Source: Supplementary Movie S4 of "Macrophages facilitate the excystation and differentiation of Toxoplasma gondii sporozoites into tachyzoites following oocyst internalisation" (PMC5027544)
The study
The authors mix mouse macrophage-like RAW 264.7 cells with oocysts of the parasite Toxoplasma gondii (Me49 strain) in culture and use live and fixed imaging to ask how the cells and oocysts interact.

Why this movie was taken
It is one of four time-lapse films of live co-cultures, and it follows two RAW macrophages near one oocyst. The oocysts are native (no bleach treatment), added at about one per macrophage. The paper describes oocysts as ovoid, about 11 × 13 µm, containing two sporocysts of about 6 × 8 µm when sporulated. Single panel, transmitted light (phase contrast), 20x lens, 37 °C; no fluorescent marker. One frame every 2 min; the printed clock runs from 24 to 128 min and counts from the addition of oocysts, which first had to settle into the focal plane of the cells. Scale bar 10 µm. A white arrow in later frames was added by the authors.

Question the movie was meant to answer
What do the two macrophages and the oocyst do over time when they are close to one another?

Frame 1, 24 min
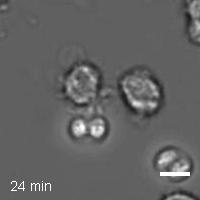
Two RAW macrophages sit beside a target about as large as themselves. The nearby oocyst is sporulated: two bright, highly refractile sporocysts lie inside one wall, and in *Toxoplasma* each normally holds four sporozoites. The wall is a tough, multilayered shell that protects the parasite in the environment. In natural infection, sporozoites usually excyst in the gut, so a macrophage meeting an intact oocyst has to deal with the shell first.

Macrophages generally explore with actin-driven ruffles and filopodia, and when surface receptors bind a particle, actin pushes a phagocytic cup around it. Engulfing something 11–13 µm across would demand a great deal of extra membrane and cell spreading. The experiment therefore asks whether these cells find, hold, move or ingest the oocyst, and whether the two cells compete or cooperate.

At 24 min neither has engulfed it. Both cell bodies are compact, but the closer macrophage is already probing: thin, faint processes span the few micrometres to the oocyst, and another points toward its neighbour. These probably include filopodia or small ruffles, though phase contrast cannot show whether they have bound the wall. The second macrophage remains separate, with only a faint fringe at its edge. Another sporulated oocyst lies farther away, apparently untouched.

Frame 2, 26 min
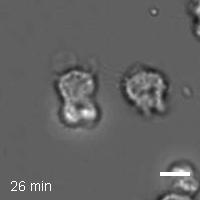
The closer macrophage has gone from probing to firm contact in a single 2-min interval. The gap of a few micrometres is gone, and cell and oocyst now share one continuous, waisted outline. Most of the approach was made by the oocyst, which moved about 5 µm toward a cell body that shifted less, and the thin processes that had spanned the gap are no longer visible. The distant oocyst moved a similar distance in a different direction, so a common drift does not explain the approach. The processes probably bound the wall and retracted, with actin flow and myosin reeling the oocyst in, though a chance encounter is possible.

The macrophage may now be spreading membrane over the oocyst as an early phagocytic cup, but phase contrast cannot separate this from close apposition, and complete engulfment is not shown. Both sporocysts remain refractile, with no sign of excystation. The second macrophage is reshaping its edge into short protrusions but has not reached the pair.

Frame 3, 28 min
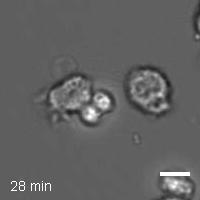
The macrophage keeps hold of the oocyst but has not swallowed it. The oocyst has swung about 6 µm around the cell to the side facing the second macrophage, and the line joining its sporocysts has turned in the same direction, as expected if the wall is attached and the pair pivots together. The macrophage has meanwhile elongated and put out short protrusions on its far side, probably actin-driven ruffles gripping the substrate while the contact is carried round. Passive rolling may contribute. The distant oocyst also shifted and turned, but it now lies against another cell, so it is not a free-floating comparison.

A distinct boundary now separates cell from oocyst, so the continuous outline at 26 min was probably close apposition rather than an advancing cup. The sporocysts look sharper, with a notch in the outline between them. The wall may be indented, but the distant oocyst also went from a round to a waisted and then narrow outline as it turned, so a new viewing angle is at least as likely. Neither sporocyst has visibly opened.

The second macrophage has rounded up and withdrawn most of its edge protrusions. The gap to the oocyst has narrowed to about 4 µm, mainly because the oocyst was moved.

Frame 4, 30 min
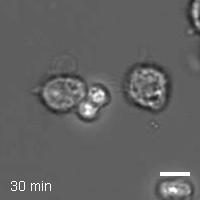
The macrophage keeps its hold on the oocyst and seems to tow it as it shifts away from its neighbour. Cell and oocyst each moved about 2 µm, both with a component away from the second macrophage, and stayed in contact while the sporocyst axis turned only slightly. That fits a wall stuck to the cell surface better than two bodies that merely touch, although the distant oocyst also shifted.

The macrophage has withdrawn the protrusions along its lower margin and become a smooth oval with one short process on its far side. Cortical actomyosin has probably tightened as those protrusions retracted, with the remaining process perhaps a foothold. The boundary with the oocyst stays sharp, so no advancing cup is evident. The notch and both refractile sporocysts persist, with no visible opening.

The second macrophage has drawn in its corner bulge. The gap to the oocyst has widened to about 5 µm; very faint streaks there may be fine processes, but contact is not established.

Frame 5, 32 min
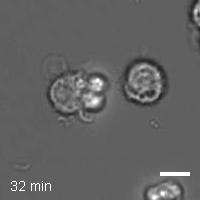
The macrophage has switched from a smooth, contracted shape to active membrane work at the oocyst. It has withdrawn the short process on its far side and rounded up, while a thin, curved process about 5 µm long now extends from the contact zone under one end of the oocyst. The formerly sharp boundary is interrupted by granular, knobbly cell surface and a small refractile body beside the other sporocyst. Receptor engagement has probably triggered local actin assembly, making ruffles or one lip of a phagocytic cup. Still, a similar crescent lies free in the medium, so the curved object could also be debris or a free sporozoite; nothing shows that one left this oocyst.

The oocyst has moved about 3 µm along the cell and turned by roughly 20° without losing contact, which supports attachment. Its far surface remains uncovered, and both sporocysts stay refractile. The second macrophage has become almost circular and remains about 5 µm away, showing no visible recruitment.

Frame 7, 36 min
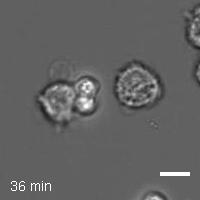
The macrophage keeps its grip on the oocyst but does its most vigorous membrane work on the opposite side. By 34 min it had stretched out and sent a fan of spiky processes, probably actin-driven filopodia, away from the oocyst, plus one stout process from its lower flank. By 36 min it has pulled most of these back into a bright marginal ridge and small remnants. Such a burst suggests substrate probing or traction more than cup growth.

The curved process and refractile body vanished by 34 min, so the possible cup lip at 32 min was at most transient, and may have been loose material. A sharp boundary again separates cell and oocyst, with both sporocysts still refractile.

The second macrophage has become broader, blunter-cornered and more granular, probably starting to spread, but remains about 5 µm from the oocyst. The oocyst and the second macrophage each moved about 2.5–3 µm in roughly the same direction, while a tiny particle that settled beside the second cell at 30 min stayed in place. Whole-field drift therefore does not explain the movement. The first cell may be towing its oocyst while the second crawls after the pair, but local flow on weakly attached cells, or independent migration, would look alike.

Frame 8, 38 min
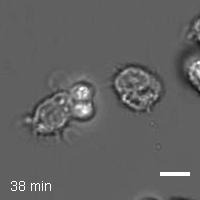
The macrophage is stretching away from the oocyst without losing it, and this time towing is better supported. The cell body elongates and its centre shifts about 4 µm away from its neighbour. The oocyst follows by about 2 µm, while the second macrophage and a speck near it stay almost still, so whole-field drift cannot explain the movement. A faint ring beside the pair also shifts, so local flow remains possible.

Several fine, curved processes now fan from the lower flank and a small knob projects from the far end, probably actin-rich footholds for traction. The contact has broadened, with cell surface filling the dark cleft beside the lower sporocyst. This may be flattening against the wall or an early cup, but the oocyst's far side is still uncovered. Bright and dark spots near the contact may be vesicles or surface folds. Both sporocysts remain refractile.

The second macrophage has grown short spikes and shows dark, vacuole-like spaces, suggesting renewed surface activity, but the gap has widened to about 6 µm.

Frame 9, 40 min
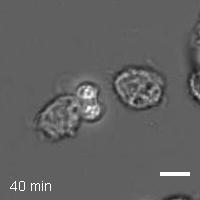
The macrophage has let go of its far-side footholds and recoiled toward its neighbour, with the oocyst still attached. The end knob and curved lower processes have gone, leaving a broader body with a blunt, ruffled lower edge. Cell and oocyst both shifted about 2–3 µm back while the near edge of the second macrophage barely moved. The stretch at 38 min was therefore not sustained towing; it was probably one stroke of a protrusion and retraction cycle, as adhesions failed and actomyosin pulled the cell in, although local flow could contribute.

The oocyst has turned about 10°, and contact now lies mainly at its waist and lower sporocyst. No membrane covers its far side, so a growing cup is not supported. The sporocysts stand slightly farther apart with granular interiors, but a tilt or focus change could produce this; neither has visibly opened. The contact-side spots now look dark, probably vacuoles seen at another focus.

The second macrophage has smoothed most spikes, though faint processes remain. The gap has narrowed to about 4–5 µm because the pair came back.

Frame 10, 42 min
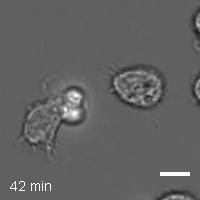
The macrophage is hauling its oocyst away from its neighbour again, in the largest joint move so far. Cell and oocyst each shift about 5–6 µm, while the second macrophage and the speck near it stay nearly still, widening the gap to about 9 µm. That strengthens the case for attachment and towing, although the faint ring beside the pair moves the same way, so it is either stuck to them or carried by local flow.

The cell body has pulled out into a granular neck at the oocyst. Its far edge bristles with short spikes and a longer, fine-tipped process reaches from its lower end, probably actin-rich footholds against which actomyosin pulls. The oocyst has turned about 20°, and its sporocysts now look closer and blurrier, so their wider spacing at 40 min was probably tilt, not opening. Bright grains where neck meets wall could be membrane folds, but the far side shows no enclosing cup.

The second macrophage points fine spikes toward the pair, still far short of contact.

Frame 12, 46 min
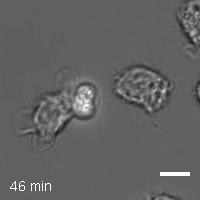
The macrophage has run through another contraction and spreading cycle, bringing the oocyst about 4 µm back toward its neighbour. By 44 min it had withdrawn nearly all its processes and the neck, rounding into a smooth oval; by 46 min it had spread again, re-formed a broad neck at the oocyst and bore far-side processes. Most of the return came in that second step, while the second macrophage's body and its nearby speck barely moved. The haul at 42 min was therefore reversible, like the stretch at 38 min.

The stout far-side process ends near the cell's earlier margin, so it may be a retraction fibre, whereas the thin curved edge lies beyond it and is probably a new ruffle. The faint ring again follows the pair, suggesting that it is stuck to them.

Contact survives rounding and respreading, but no cup encloses the oocyst. The sporocysts look merged and granular, probably from tilt or focus, without visible opening. The second macrophage has spread into an angular shape, and the gap has narrowed to about 6–7 µm, mainly through the pair's return.

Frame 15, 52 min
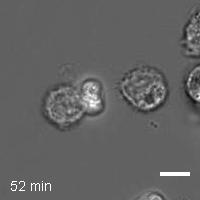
The first macrophage completes another stretch and recoil cycle, and its grip on the oocyst outlasts it. By 48 min it had drawn into a spindle about 19 µm long, with a tapered end on the far side, yet the oocyst barely moved. That pull deformed the cell instead of hauling the target. By 50 min the tail had collapsed into a spiky, rounded body, and by 52 min most spikes were gone. The cell body shifted nearly 5 µm, the oocyst about 3 µm, both toward the neighbour; probably the far adhesions released and cortical actomyosin tightened.

Contact persists at the oocyst's waist and lower sporocyst, but the far side remains uncovered and neither sporocyst has visibly opened.

The second macrophage rounds up, yet at 48 min faint processes, probably filopodia, extend about 5 µm toward the oocyst, stopping just short, then shorten. This is its closest probing so far, though the direction could be chance. The gap is about 6 µm.

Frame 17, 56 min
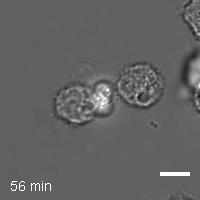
The first macrophage has carried its oocyst almost onto the second, so both cells may now be touching the same target. It sprouts short spikes around its margin at 54 min, then pulls most back and rounds up by 56 min. Cell body and oocyst shift together by about 3–4 µm toward the neighbour, mostly in the second step. The speck nearby stays put, which argues against whole-field drift; the probable engine is the same protrusion and contraction cycle as before, with the wall still bound at the waist.

The second macrophage contributes about 1 µm. It bristles with short processes at 54 min and then becomes round and granular, keeping one large dark vacuole of unknown content. The gap has shrunk from about 6 to 1–2 µm, and small beaded structures now bridge it. These are probably short filopodia or ruffles reaching the wall, but overlapping phase halos could mimic contact.

Both sporocysts remain refractile, and no cup encloses the oocyst from either side.

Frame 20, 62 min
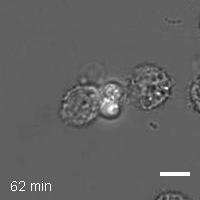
The second macrophage now engages the oocyst with a thin spread edge instead of its whole body. At 58 min a pale, finely granular margin reaches almost to the wall, and at 60 min it draws back, reopening a gap of about 3–4 µm. By 62 min the edge and small beaded processes bridge most of that gap again, while the vacuole-rich body sits about 3 µm farther away. Actin polymerisation is probably driving a lamella or ruffles forward. Contact remains likely but unproven, and the 60-min gap shows that any bond at 56 min was not yet a firm grip.

The first macrophage keeps hold throughout. It pivots at the contact with a ruffled lower flank, sends a tapered process about 7 µm out on its far side, then retracts it and rounds up, as in earlier cycles. The oocyst ends about 2–3 µm nearer the neighbour's original position, though no steady pull by either cell is evident.

Both sporocysts are distinct again, so their merged look was probably tilt or focus. Neither has opened, and no cup encloses the oocyst.

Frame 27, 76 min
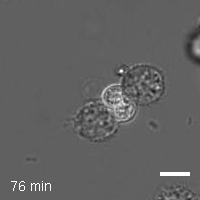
The second macrophage now commits to the oocyst, so both cells hold one target from opposite sides. At 64 min its body advances about 3 µm and lies flush against the wall, and contact holds in every later view, unlike the brief touches before. By 76 min its edge overlaps one sporocyst, which could be an early cup or the rounded body simply lying over the oocyst.

The first macrophage stays attached while it spreads spikes, swings about 5 µm around the oocyst between 68 and 72 min, then rounds up. The oocyst turns about 45° overall, in the same sense as the line joining the cells, while a nearby speck stays fixed. That favours adhesion to both cells, with their actomyosin cycles turning the trio. The cell centres end about 5 µm closer.

The oocyst's outline is now deeply notched, hugging each sporocyst. The cells may be pressing on the wall, but orientation and focus also changed. Neither sporocyst has visibly opened, and engulfment remains incomplete.

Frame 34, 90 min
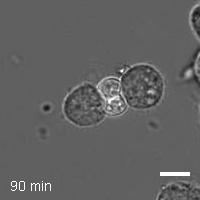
Both macrophages keep hold of the oocyst, which is now clamped between them but not swallowed. The second macrophage stays almost in place and rounds up smoothly against both sporocysts. The first swings about 6 µm around the oocyst, mostly between 80 and 84 min, then loses its spiky fringe, becoming a smooth teardrop drawn toward the contact. The oocyst follows by about 3 µm and turns roughly 15°, in step with the line joining the cells, while the nearby speck stays fixed. The second cell probably acts as the anchor, with the first cell's actomyosin swinging the oocyst against it.

A sharp boundary now separates the second macrophage from the oocyst, so the overlap at 76 min was probably its rounded body lying over the wall, not an early cup. The oocyst's flanks look concave at the waist, with both cells nestled there. Adhesion and pressure could be deforming the wall, though it was notched earlier and its orientation has changed. Both sporocysts remain intact, and the oocyst's two ends are uncovered.

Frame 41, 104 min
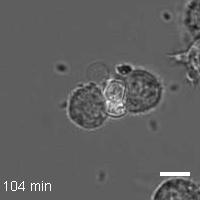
Both macrophages keep the oocyst clamped, and its outline changes from a waisted figure-eight to a straighter-sided barrel, most clearly by 100 min. The cell centres end only about 1 µm closer, so there is little sign of a growing squeeze. The oocyst also turns about 15° while the line joining the cells barely turns, so a new viewing angle probably explains the shape, especially as *Toxoplasma* oocysts are very rigid for biological particles (PMC7248298). Some bending of the wall cannot be excluded. Rotation between nearly stationary cells suggests sliding or uneven pulling at the contacts.

The second macrophage shows a granular knob beside the oocyst at 98–102 min, where a small refractile particle had been stuck to it since 74 min. At 102 min a separate dark particle sits just above the knob, and at 104 min a compact dark body lies on the cell there. This is more likely captured debris than a contracted ruffle, though the granular knob may include membrane. The cell's border with the oocyst also softens, so an early membrane lip is possible, but no cup is clear. The first macrophage becomes angular, then bumpy along its upper margin, again resuming surface activity after its smooth phase.

The lower sporocyst looks bright and irregular, probably from tilt; excystation is not evident.

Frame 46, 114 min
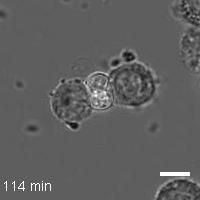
The two macrophages and the oocyst now travel as one unit. From 104 to 112 min the oocyst stays within about 2 µm, then by 114 min it and the first macrophage jump over 4 µm, away from the second, which follows by only 2–3 µm. The speck nearby stays fixed, so whole-field drift is excluded. The first cell probably pulled by contracting against its far-side adhesions, with both cells still bound to the wall; the faint ring moves too, so local flow may contribute.

The oocyst regains its waist from 108 min, so the barrel shape was transient, reflecting tilt or elastic flattening, not lasting damage. Both sporocysts remain intact and no cup encloses them.

The second macrophage broadens, revealing a large round inner contour, probably its nucleus. Its dark knob breaks into grains, and a stalked dark body appears on the first cell at 112 min. Similar particles float nearby, so both are probably captured debris, though ruffles or blebs remain possible.

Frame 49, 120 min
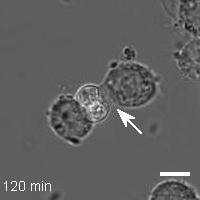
The first macrophage pulls the oocyst away from the second, which stretches instead of letting go. By 120 min the oocyst has moved about 4–5 µm and the first cell about 6 µm, while the second cell's body and the nearby speck hardly move. From 118 min a pale, thin zone about 3 µm wide opens between oocyst and second cell body, where the arrow points, and a taut edge still runs from that body to one end of the oocyst. This is probably a sheet of membrane and cytoplasm bound to the wall, loaded like a tether, although an advancing lamella could look similar.

The first cell looked ragged and spiky at 116–118 min, then became compact with a sharp rim, so contraction probably drove the later pull. The oocyst turned about 10–15° with the line joining the cells, again favouring two-sided adhesion. Both sporocysts remain intact, and no enclosing cup is clear: this resembles a tug-of-war more than ingestion.

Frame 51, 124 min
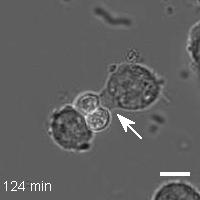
The second macrophage keeps its hold as the first drags the oocyst another 3 µm away, and the pale zone between them stretches into a clear neck. The oocyst and first cell move together at a steady pace over the 4 min. The settled particle nearby stays fixed, so drift is excluded. The neck lengthens to about 5 µm, its edges curving inward from the cell body to the oocyst's upper end and waist. Lengthening as the oocyst recedes supports the tether over an advancing lamella.

The pull also reaches into the second cell in a graded way. A bright granule at the base of the neck shifts more than 2 µm with the oocyst, while the cell's core shifts only about 1 µm. That is what a stretched body would do if one side were bound to the oocyst and the rest probably anchored to the substrate; a thin, straight process on its far side could be one foothold.

The first cell stays compact, consistent with sustained contraction. The oocyst barely turns, but its waist deepens and each sporocyst shows a crisp, intact rim. Tension may be moulding the wall around them, though focus has also sharpened. No cup encloses the oocyst.

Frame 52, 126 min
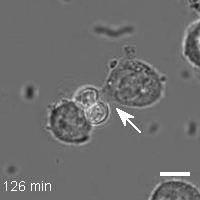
The tug-of-war eases: both macrophages keep their grip, and the oocyst springs back about 2 µm, nearly to where it was at 122 min. The first macrophage moves with it, mostly sideways to the neck, so the distance between the oocyst and the second cell hardly changes. The granule at the base of the neck also returns about 2 µm, and the second cell's body about 1 µm the same way, while a small settled particle nearby stays fixed. The oocyst and the near side of the second cell therefore still move as if coupled; the first cell has probably relaxed part of its pull.

The second macrophage has lost its crisp border with the neck, and granular cytoplasm now grades from around its rounded inner contour toward the wall. It has probably spread into the tether, easing the tension, though focus or the brighter image from this frame on could also soften that border. The thin process on its far side has gone, so any foothold there was temporary.

The first macrophage bears short spikes on its far side, suggesting renewed probing. Both sporocyst rims look intact, and no cup encloses the oocyst.

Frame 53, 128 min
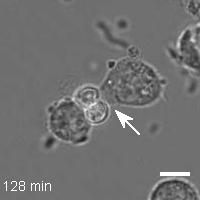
Both macrophages now hold the oocyst in a near standstill. The oocyst and both cell bodies move by only about 0.5 µm or less, while out-of-focus particles around them shift by many micrometres, so the cells are probably anchored to the substrate with their pulls roughly balanced. The second macrophage still reaches the wall through a broad, granular wedge, and its upper edge has become a cleaner, straighter line down to the oocyst. That supports cytoplasm having spread into the former tether, with some tension remaining. A fine process again shows on its far side, perhaps a retraction fibre or new foothold.

The first macrophage has exchanged most of its far-side spikes for a blunt knob, probably a ruffle. The grainy material on top of the second cell now looks like a rounded body, either captured debris or a bleb.

Both sporocyst rims remain intact; the changed interior texture is probably focus. At the movie's end, the oocyst is shared, moved and held, but neither visibly opened nor engulfed.

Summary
Macrophages explore with short-lived protrusions, hold particles at their surface and contract; actin and myosin probably drive this, though neither was labelled. At 24 min the first macrophage has fine processes spanning the gap to the oocyst. At 26 min they touch, and contact appears to last to the end. From 28 to 62 min this cell repeatedly stretches, sprouts spikes, retracts and rounds up, often shifting the oocyst a few micrometres back and forth. The second macrophage stays about 4–9 µm away until 56 min, when the oocyst comes within 1–2 µm of it. Its edge advances and withdraws, then holds from 64 min. From 76 to 112 min both cells clamp the oocyst. At 114–124 min the first cell draws away with it, and the second stretches into a neck instead of detaching. At 126 min the oocyst springs back about 2 µm; by 128 min movement nearly stops and the second cell's cytoplasm fills the neck. Neither sporocyst visibly opens, and no enclosing cup is clear.

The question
The first macrophage contacts, holds and moves the oocyst; the second joins later, and both then share it without visibly engulfing it. The movie answers this partly. Contact and joint movement are clear (26, 38–42 and 52 min), as is the two-sided hold (64–104 min). The best evidence that the second cell truly adheres is the neck at 120–126 min: a granule at its base moves out and back with the oocyst, while the cell's core moves less. A particle settled in the dish from 30 min stays put, so stage drift is excluded after that, but local flow may contribute, particularly early on. A tug-of-war fits, but two cells moving independently while stuck to one target would look similar. Phase contrast cannot exclude thin membrane over the oocyst, and the later outcome is unknown after 128 min.

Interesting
1. Holding seems uncoupled from swallowing: the first cell's grip lasts about 100 min without a clear cup. In companion Movie S2, seen with similar optics, an oocyst comes to lie inside a cell's outline about 20 min after contact, so engulfment would probably be visible here. In later work the median time to finish, among cells that finished, was 46 min, yet 13 of 42 were still unfinished at 240 min; blocking actin left oocysts attached but not enclosed (PMC7248298). Pulling by a second cell may stall the cup, or this may be a slow case. Confidence is moderate. Test with an actin reporter and membrane dye in 3D, comparing oocysts held by one cell and by two.

2. The waist probably does not need cell pressure. This oocyst is waisted at 24 min, before firm contact; the distant one looks round at 24 min and waisted at 26 min as it turns; and in Movie S1 an oocyst that no macrophage touches stays waisted throughout. Viewing angle, or a wall lying close around the sporocysts, could explain this. Confidence is moderate. Test with 3D imaging of wall autofluorescence, with and without macrophages.

3. A faint ring about 7 µm across travels with the first cell and oocyst (24, 36 and 104 min). It could be a large bleb, or an empty, sporocyst-sized wall stuck to them. Confidence is low on identity, moderate on attachment. Test with membrane dye, wall autofluorescence and sporocyst-wall antibody.

